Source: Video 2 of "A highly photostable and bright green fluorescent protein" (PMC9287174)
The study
The authors isolate a green fluorescent protein, StayGold, from the jellyfish Cytaeis uchidae, engineer versions targeted to different parts of the cell, and test them in several kinds of live and fixed-cell fluorescence microscopy.

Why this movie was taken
It is part of the work on the endoplasmic reticulum (ER). One living COS-7 cell expresses er-(n2)oxStayGold(c4), a soluble marker carried into the ER lumen by a calreticulin signal peptide and an ER retention signal; white signal is the ER. No drug is described for this movie. Single panel, reconstructed super-resolution images from lattice SIM (a form of 3D-SIM; Elyra 7, burst mode, 37 °C). The field is cell-wide, covering peripheral and perinuclear ER. The original has 736 frames at 134.47 frames/s (about 7.4 ms apart), continuous for 5.473 s; the printed clock is in ms. The file is heavily compressed and only about half of its frames appear distinct. No scale bar is visible in the frames supplied.

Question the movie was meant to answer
How does the ER network behave across the cell on a millisecond time scale, and does this differ between regions?

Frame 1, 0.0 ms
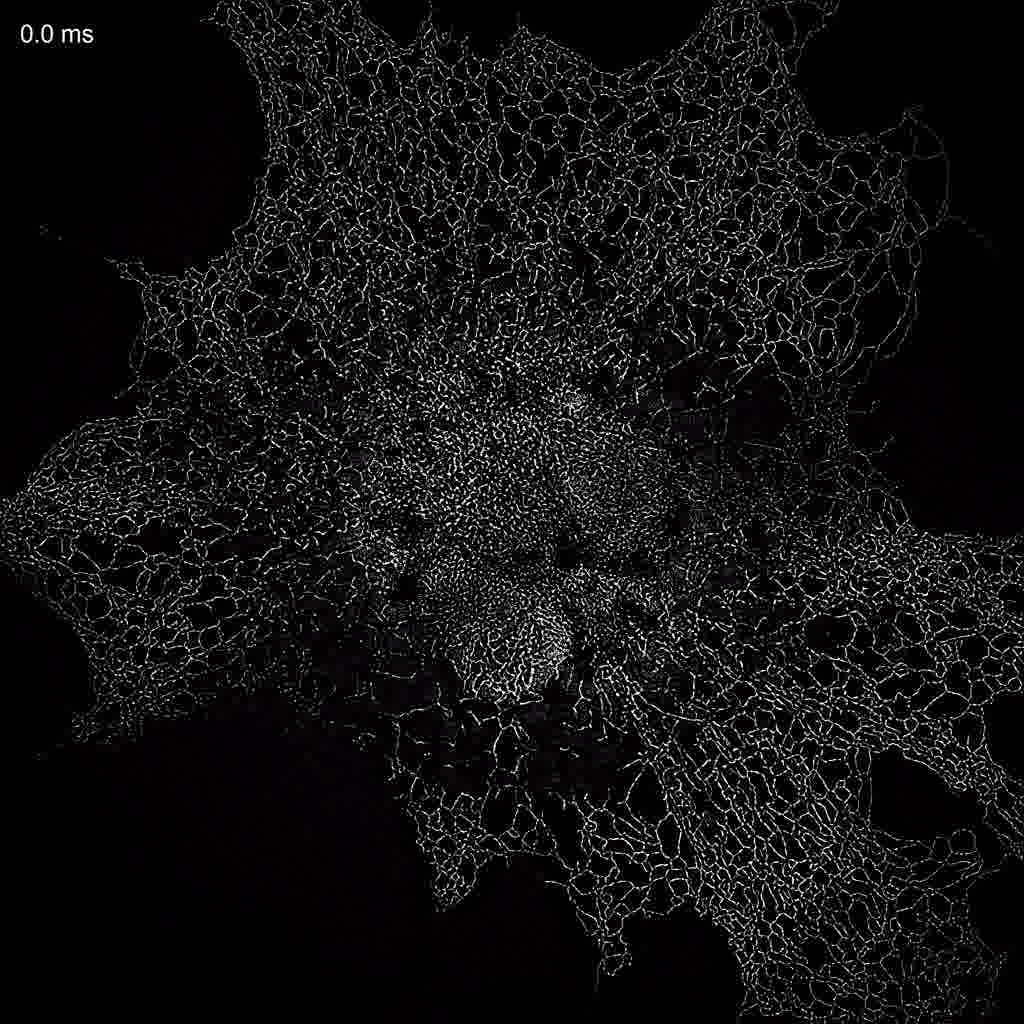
The ER of this COS-7 cell is one membrane-bound compartment running from the nuclear region to the cell margins, and er-(n2)oxStayGold(c4) fills its lumen, so the signal shows where the lumen is rather than the membrane itself. In other work, reticulon-family proteins curve ER membrane into tubules, atlastins fuse them into three-way junctions, and motors and growing microtubule tips pull out new ones. In COS-7 cells new tubules grow at about 1 µm/s while membrane tension slides junctions and closes loops (PMC11494354), so 5.5 s is long enough to see rewiring. The 7.4 ms frame spacing is finer than the true time resolution, because burst mode reuses raw exposures in neighbouring images (PMC7901338); the fastest jitter is therefore probably blurred.

At the start, the peripheral ER is an extended, well-connected network: tubules meet mostly at three-way junctions and enclose polygons of cytosol, wide in some lobes and tight in others. In the lower right lobe many tubules run roughly parallel to the lobe's long axis, probably along microtubules. Toward the cell centre the ER packs into a dense mass where single tubules are hard to follow. The cell is thicker there and probably holds stacked tubules and sheets, but reconstruction of crowded, out-of-focus signal could also produce this speckled texture. One frame says nothing yet about motion.

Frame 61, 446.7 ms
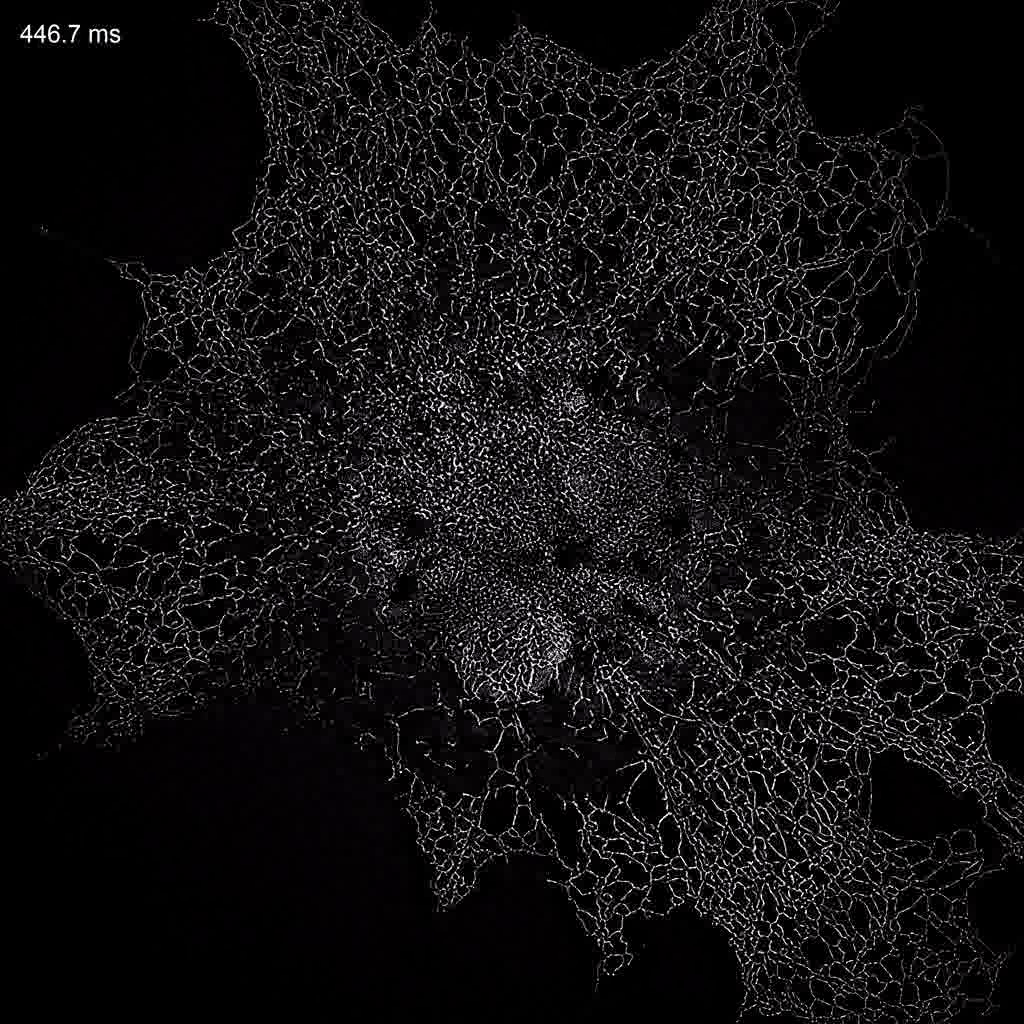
Most of the peripheral ER keeps its connections over this first 0.45 s, but its tubules move visibly between them. The diagonal tubule at the upper right edge of the perinuclear mass swings sideways by more than its own imaged width, probably pushed by thermal and cytoskeletal forces while its ends stay joined. In the right half of the upper lobe, the stalk of a three-way junction swings too. At the notch in the left margin, between the upper left and left lobes, a faint second tubule becomes visible beneath a short strand that ends freely. I see no clear fusion or loop closure yet, while the large polygons and the parallel tubules of the lower right lobe persist.

The perinuclear ER does not stand out as faster. Its short segments remain recognisable between views 30 to 75 ms apart, about as well as the peripheral tubules do, and the lower dome and the dark gaps, probably occupied by other organelles, stay put. Much of the fine central pattern is therefore reproducible over tens of milliseconds rather than fresh noise in every image, though overlapping raw exposures help it look steady.

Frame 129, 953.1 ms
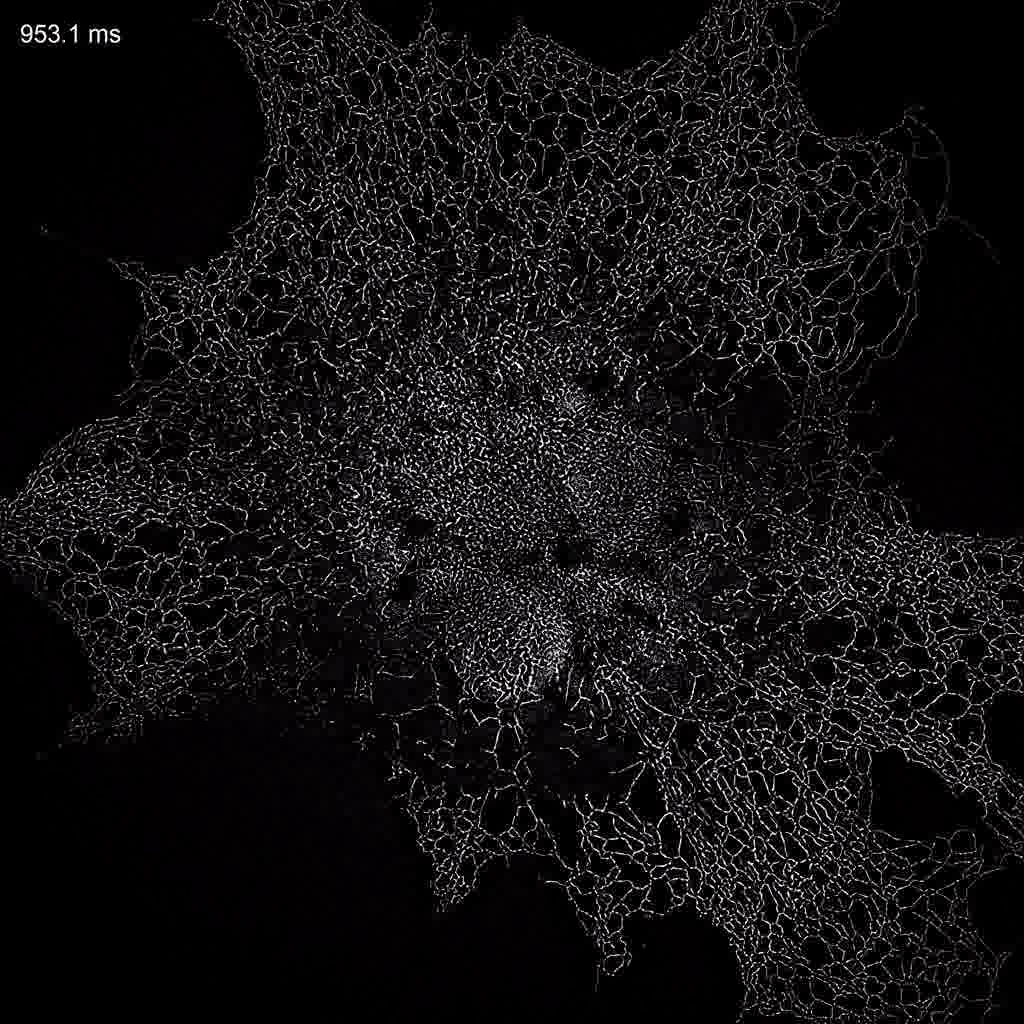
The peripheral ER keeps most of its polygons to nearly one second, but individual tubules are lengthening and bending. Just right of the lower dome, a straight tubule that was short at 447 ms is longer by 953 ms, through extension or by coming into focus along its length. In the upper lobe, the stalk of the moving three-way junction bends toward the cell's left. The diagonal tubule at the upper right edge of the perinuclear mass swings back toward its starting course, so that movement was reversible bending between lasting attachments. The arched tubules at the right margin and the long parallel tubules of the lower right lobe persist.

In the perinuclear ER, the winding segments of the lower dome stay recognisable for tens of milliseconds around 953 ms and the pattern does not drift in any consistent direction. The central ER is therefore not moving in bulk, and its pattern changes gradually, as the peripheral pattern also does.

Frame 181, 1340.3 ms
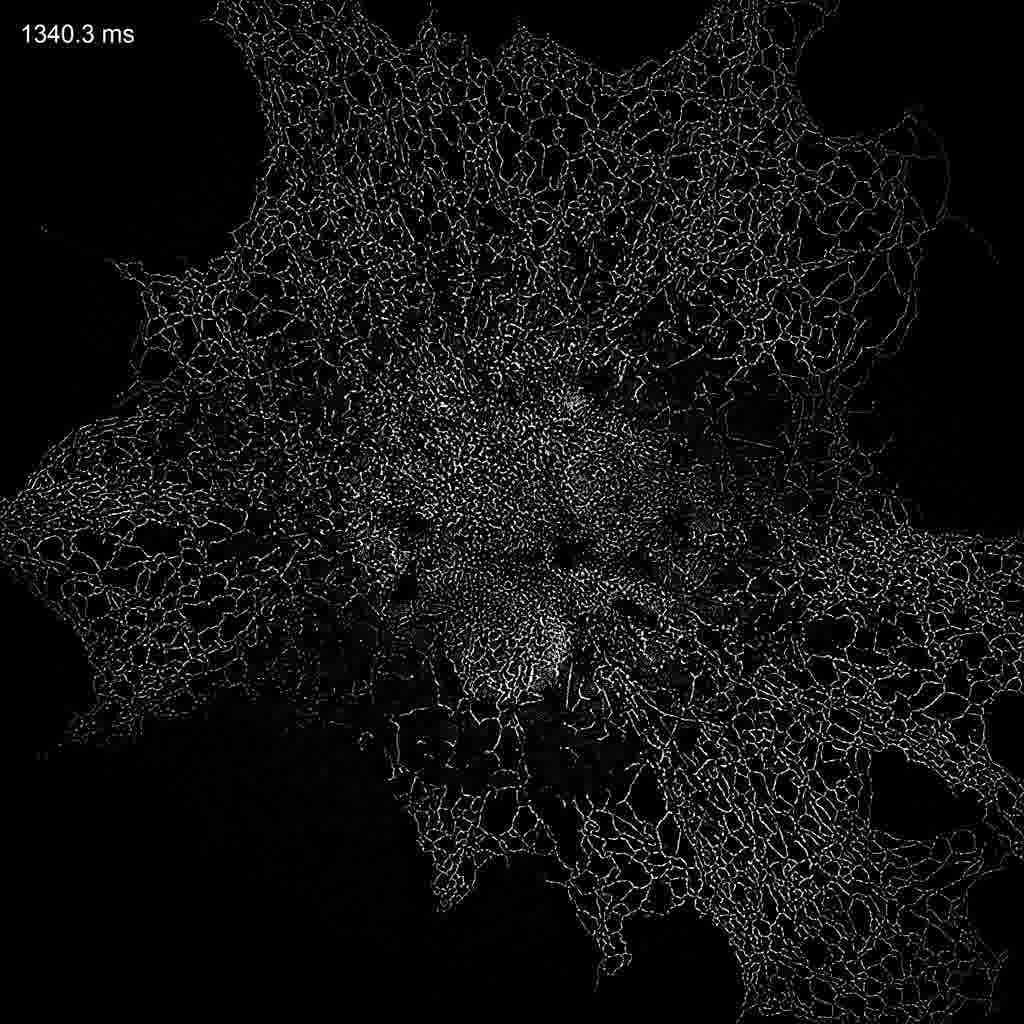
The ER is beginning to change its local connections. In the upper lobe, the moving three-way junction still has both upper arms at 953 ms, but its right arm is fading by 1340 ms, leaving the stalk and left arm closer to one curved tubule. Membrane tension could produce this by pulling the arm into a neighbouring junction, as tension-driven sliding does in other COS-7 networks (PMC11494354), though here the force is inferred. Near the lower right lobe, the right wall of an open polygon appears to lose contact with the tubules at its base. The straight tubule beside the lower dome keeps lengthening. The lumen otherwise stays continuous: tubules do not fragment or swell under this rapid imaging, so these changes probably belong to a healthy network.

The perinuclear ER keeps its fixed dark gaps and its lower dome. Around the dense mass, in the ring where the ER thins out, the pattern is lost somewhat sooner than in the mass itself, so rapid change does not simply follow how densely the ER is packed.

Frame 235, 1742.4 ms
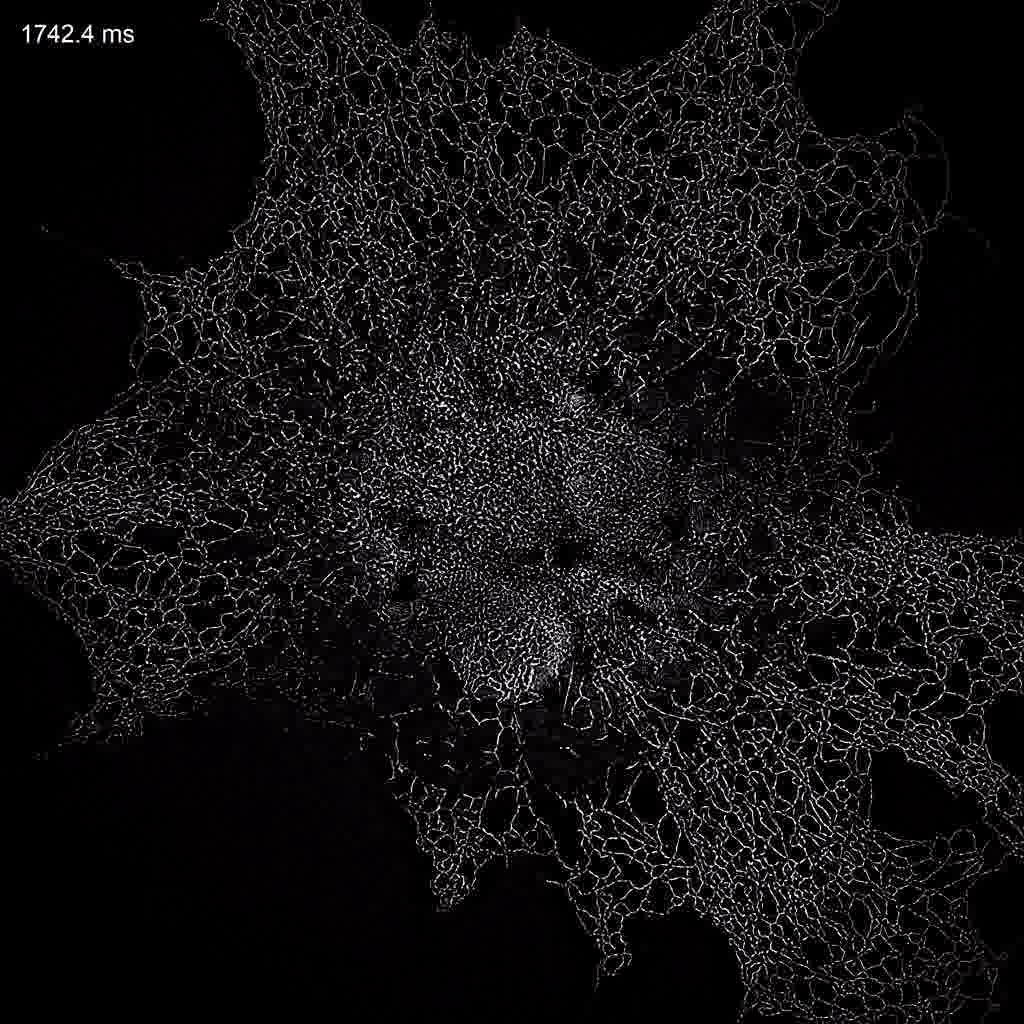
The ER extends a tubule at the left margin. In the notch between the upper left and left lobes, the second strand lengthens toward the left lobe between 1340 and 1742 ms, roughly along the line of the cell edge. A motor carrying membrane along a microtubule, or attachment to a growing microtubule tip, could pull it, but neither is labelled. In the upper lobe, the former three-way junction is now a single curved tubule, so two cytosolic spaces have merged around it. The polygon wall near the lower right lobe meets the tubules at its base again, which shows that some contacts come and go. Most peripheral polygons and the parallel tubules of the lower right lobe persist.

In the perinuclear ER, segments remain broadly similar between views 60 to 75 ms apart and do not become more ordered or drift. Part of the mass may be nuclear envelope, whose lumen is continuous with the ER; such a sheet could be reconstructed as speckle, a reason not to read every central segment as a tubule.

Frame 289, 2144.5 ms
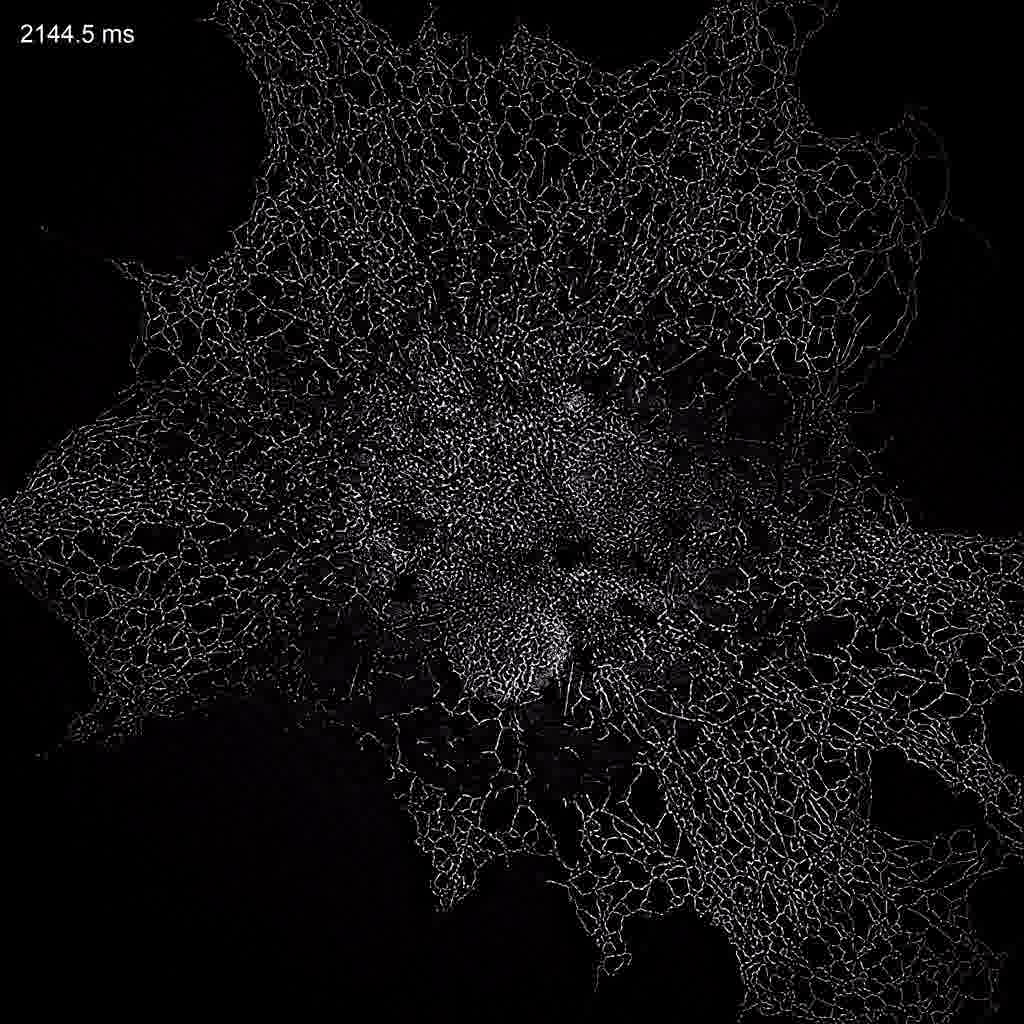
The ER keeps growing across the notch in the left margin. The new tubule now reaches close to the left lobe's network, while the short strand above it, which ends freely, draws its tip back slightly near 2 s. Growth and retraction thus occur side by side, as expected for a network that spawns and withdraws tubules in other COS-7 cells (PMC11494354). In the upper lobe, the curved tubule left by the lost junction moves away from the open space beneath it, which widens, probably as membrane tension shortens the tubule. Most other polygons, the arched tubules at the right margin and the parallel tubules of the lower right lobe persist.

The perinuclear ER keeps its main gaps and lower dome. The dome's pattern outlasts that of the upper lobe, so any motion there is local and confined and does not exceed that of the peripheral network on this measure of change.

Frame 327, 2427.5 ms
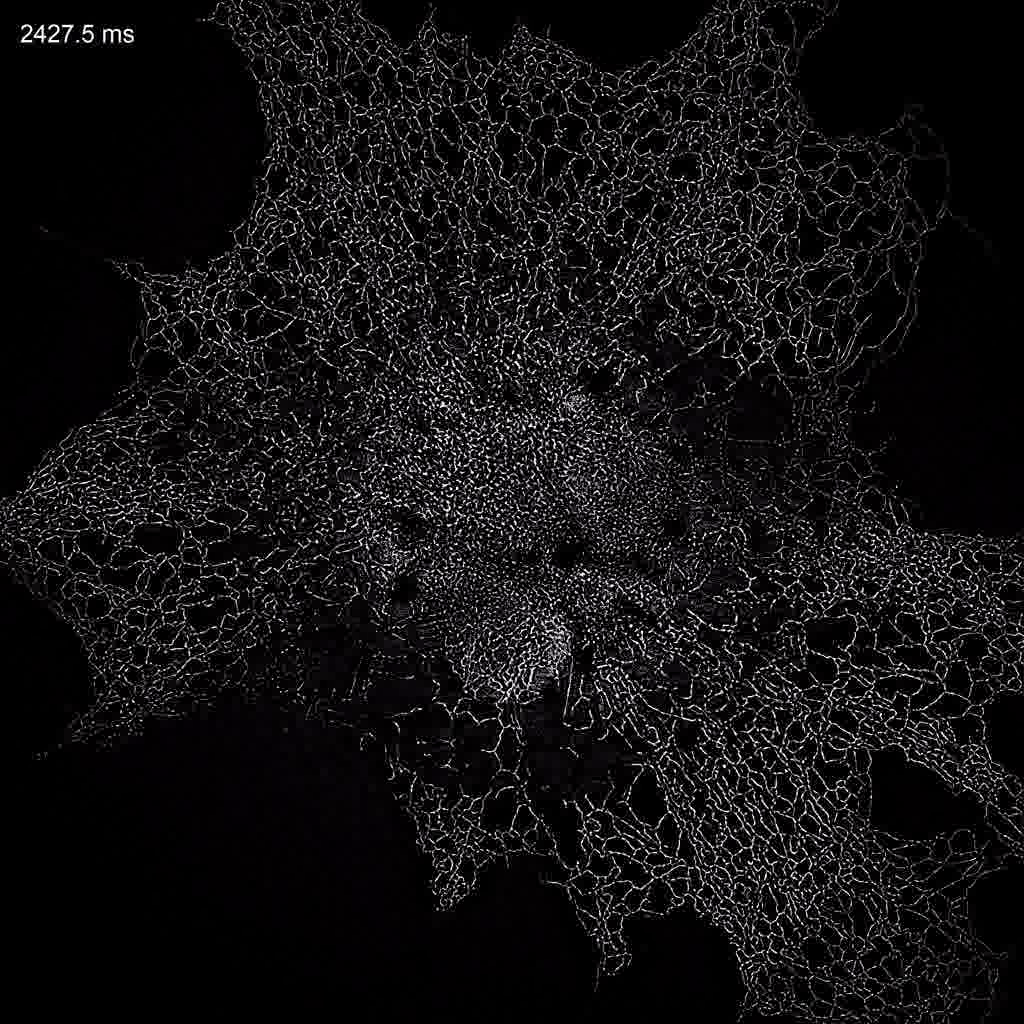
The ER continues to open a space in the upper lobe: the curved tubule left by the lost junction shifts further toward the space's upper edge between 2144 and 2427 ms. Near the lower right lobe, the left wall of the open polygon swings its lower end toward the right wall, so the polygon narrows at its base. At the left margin, the newly extended tubule stays in place across the notch. Most peripheral polygons outside these sites keep their connections. In other work, luminal proteins move rapidly through ER tubules, but er-(n2)oxStayGold(c4) already fills the lumen, so such exchange would leave little trace here.

The diagonal tubule at the upper right edge of the perinuclear mass loses signal along its middle by 2427 ms. Because it also moves sideways at other times, bending out of focus is a likely reason. The lower dome and main gaps hold position, and the straight tubule beside the dome is at about its longest.

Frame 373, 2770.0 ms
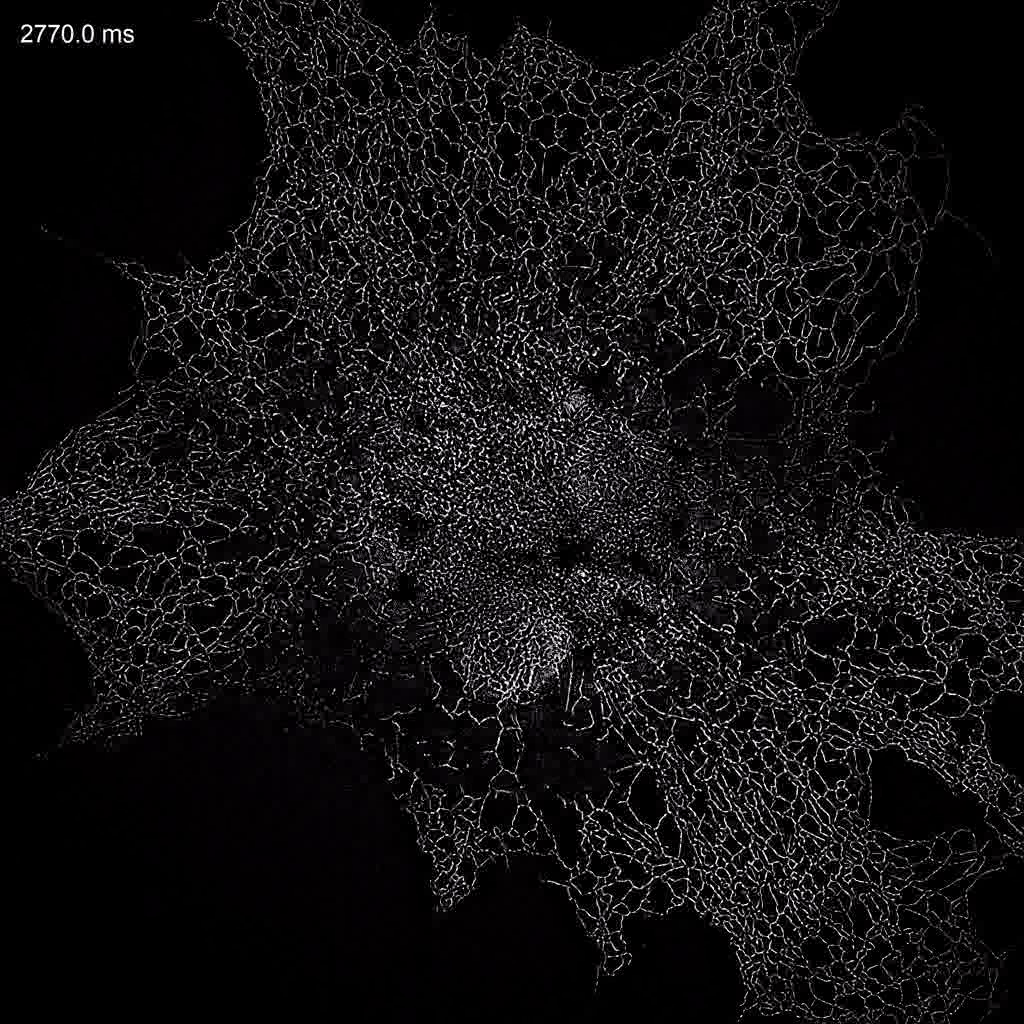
The ER reshapes one polygon near the lower right lobe. Its left wall swings until its lower end meets the base of the right wall by about 2640 ms, so the polygon comes to a point. Sliding of a junction along its neighbours would produce this without any new tubule being made. In the upper lobe, the widened cytosolic space persists. The diagonal tubule at the upper right edge of the perinuclear mass is nearly continuous again by 2770 ms. The thin strand leaving the upper left margin is so faint that its gaps probably reflect detection or compression, not a tubule that broke and rejoined. Most other polygons and the parallel tubules of the lower right lobe persist.

The perinuclear ER changes gradually around fixed gaps, and the straight tubule beside the lower dome still lies clear of the branched tubule on its right.

